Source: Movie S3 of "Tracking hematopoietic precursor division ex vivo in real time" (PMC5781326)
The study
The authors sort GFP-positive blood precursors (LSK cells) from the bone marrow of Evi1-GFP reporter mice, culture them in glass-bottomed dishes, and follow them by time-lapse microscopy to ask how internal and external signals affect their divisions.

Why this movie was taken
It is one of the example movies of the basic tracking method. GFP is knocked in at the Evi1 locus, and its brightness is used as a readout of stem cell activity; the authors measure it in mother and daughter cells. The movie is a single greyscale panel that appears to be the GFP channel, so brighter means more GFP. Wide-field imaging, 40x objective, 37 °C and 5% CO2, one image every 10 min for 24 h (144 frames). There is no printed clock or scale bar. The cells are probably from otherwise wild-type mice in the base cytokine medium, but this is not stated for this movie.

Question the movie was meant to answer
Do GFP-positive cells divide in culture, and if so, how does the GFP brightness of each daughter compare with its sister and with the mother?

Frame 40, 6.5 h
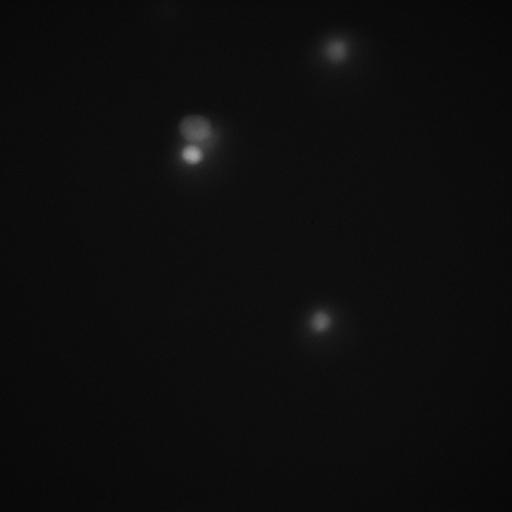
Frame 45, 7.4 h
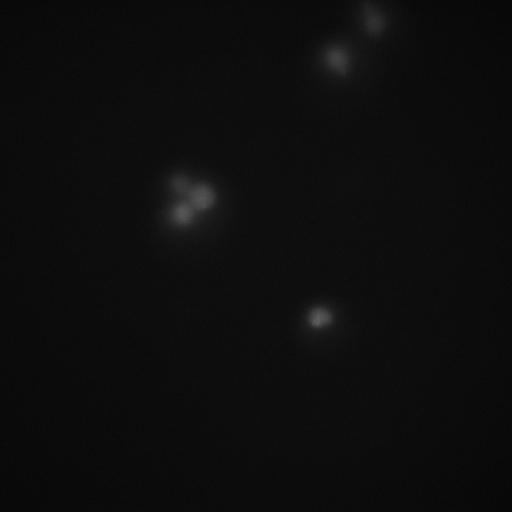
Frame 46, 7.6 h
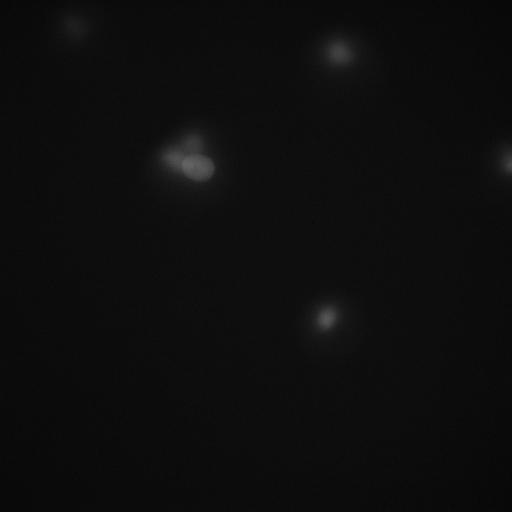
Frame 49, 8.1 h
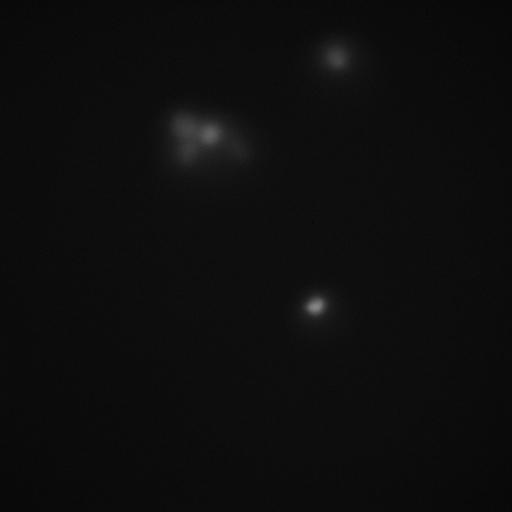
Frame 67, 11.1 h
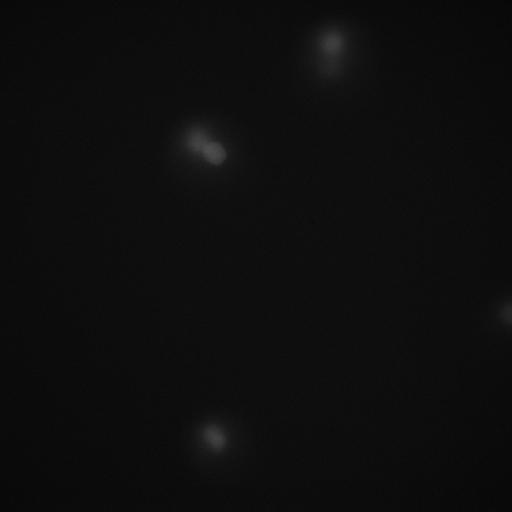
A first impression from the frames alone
Probable early, even division of the largest precursor. The notes record three cluster cells up to 9.7 h and four at 10.1 h, with total cluster GFP nearly unchanged. The large cell is never seen again, and two round cells of similar size and GFP take its place. The 10.2 h sheet is compatible with four bodies in the cluster. This is the only likely division in 24 h and bears directly on the movie's question. An even share of GFP fits passive inheritance of a long-lived protein, so it does not show equal fate. At about 10 h the cell had probably already entered the cycle before sorting (inference). No furrow was resolved, and loose cells were crossing the field at the same time.

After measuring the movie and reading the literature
Large blood precursor divides, probably evenly
About 10 hours into the movie the largest cell of a three-cell clump is replaced by two smaller cells while the clump's total light stays the same, so it very probably divided, and the two new cells look about equally bright in the two frames where all the cells can be separated well.

Not tested first: there is no DNA or membrane label, depth stack or brightfield image at the moment in question, so cleavage itself is not demonstrated, and fate is not measured.

Movie S3 follows GFP-positive blood precursors. One clump holds three cells that roll over one another: a large dim one, a bright one and a small one. The first reader proposed that the large cell divided evenly near 10 h.

The division is well supported, as one event in one movie. A large body of 24-28 px is found in 29 of 29 sampled frames up to 9.7 h. At 9.8 h a two-lobed body lies in its place, and from 10 h the clump holds four bodies. In 14 of 15 later frames sampled no sharp large body is found; the exception is an elongated component between two cells. The total light is 123.7k (SD 1.4k) before and 122-125k in the four frames after. The same measurement registered an earlier visitor as an 18k rise, so an arriving cell should have shown. Later losses account for four objects. One clear division in each of Movies S1 and S2 (2 of 2 movies) gives the same signature of a mother of about 28 px, daughters of about 22 px and constant light.

Evenness is less secure. Since the sisters cannot be tracked with certainty, I compared all three dimmer bodies. The worst pairing is 1.15 at frame 60 and 1.17 at frame 62, but 1.61 at 61 and 1.92 at 63, where cells overlap. So 2 of 4 frames show evenness whichever cells are sisters. By position, the two lobes at frame 60 differ by 1.02. Even sharing is likely, not settled. Early cycling before the sort is inference.

An even division is ordinary; the paper reports it as the commonest type. The setting is less so: the paper cites this movie for asymmetric division, and Fig. 2e appears to use frames 1 and 2. That "mother" is 19.5 px wide, no wider than one supposed daughter, and about as bright as both together, whereas mothers in the three other divisions are wider. In Movie S2, sisters stacked in depth look as narrow as one cell (4 of 4 frames), though their peak rises only about 1.4-fold. Stacking is therefore plausible, but saturation and the coarse printed brightfield panel leave it undecided, at about even odds.

The result is a new instance of a known kind, and a mild caution about scoring division symmetry in clumped, rolling cells.

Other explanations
1. A free cell joined at frames 59-61 (about 0.04). For: loose cells move over 100 px per frame. Against: no flux rise, while the frame 47 visitor gave 18k. The mid-field cell at frame 59 (32k) fits the body seen at lower right at frame 60 (33k), and the next body only enters at the left edge at frame 61. L would also remain.
2. L left and two small cells arrived (about 0.02). Needs exact cancellation; no departing large cell seen, though a cell can leave the field within one interval.
3. L was always two stacked cells (about 0.03). Against: a 24-28 px disc in 29 of 29 frames while rolling. In the S2 control, stacked sisters (4 of 4 frames) are 22-24 px wide, the width of one cell, with a raised peak; L is wide and dim.
4. Fit or focus artefact (about 0.02). Against: frame 61 shows two sharp discs plus two blurred bodies by eye; later losses account for four objects.
5. Uneven division (about 0.18, if it divided). For: worst pairings of 1.61 and 1.92 in frames 61 and 63. Against: 1.15 and 1.17 in frames 60 and 62; the large value at 61 is a blurred body beneath a sharp one, and B overlaps others at 63.

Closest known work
Nearest opened: PMC5781326 (source). Same reporter, same method, same kind of event: even divisions with equal GFP, including S1. What is left as new: this one unreported instance, in the movie offered for asymmetric division.
PMC5548907 (opened, passages): time-lapse of single mouse HSC/MPP divisions and first-division times; no Evi1-GFP.
PMC7663432 (opened, passages): paired HSC daughters compared for expressed genes and proteins (Glut1, JAM3, HK2 unequal); single isolated cells, different markers.
Search results only, not opened: PMC6168157 (HSC division symmetry with age); PMC12829991 (imaging measures of partitioning limited by detecting divisions).

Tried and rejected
Fixed-box flux: cut off the cluster at frames 50-51 and 61; replaced by a moving aperture.
RMS gain alone as detector: rejected, pre-division frames reach it.
Peak counting: not specific.
Claim that all pairings are under 1.22-fold in every frame: withdrawn; holds at frames 60 and 62, not 61 or 63.
Following each daughter to the end: not possible.
Frame 47-51 visitor as the fourth body: it moves off by frame 51 and flux returns to 122-124k.
Reading one or two cells from the Fig. 2e DIC panel: unresolved.

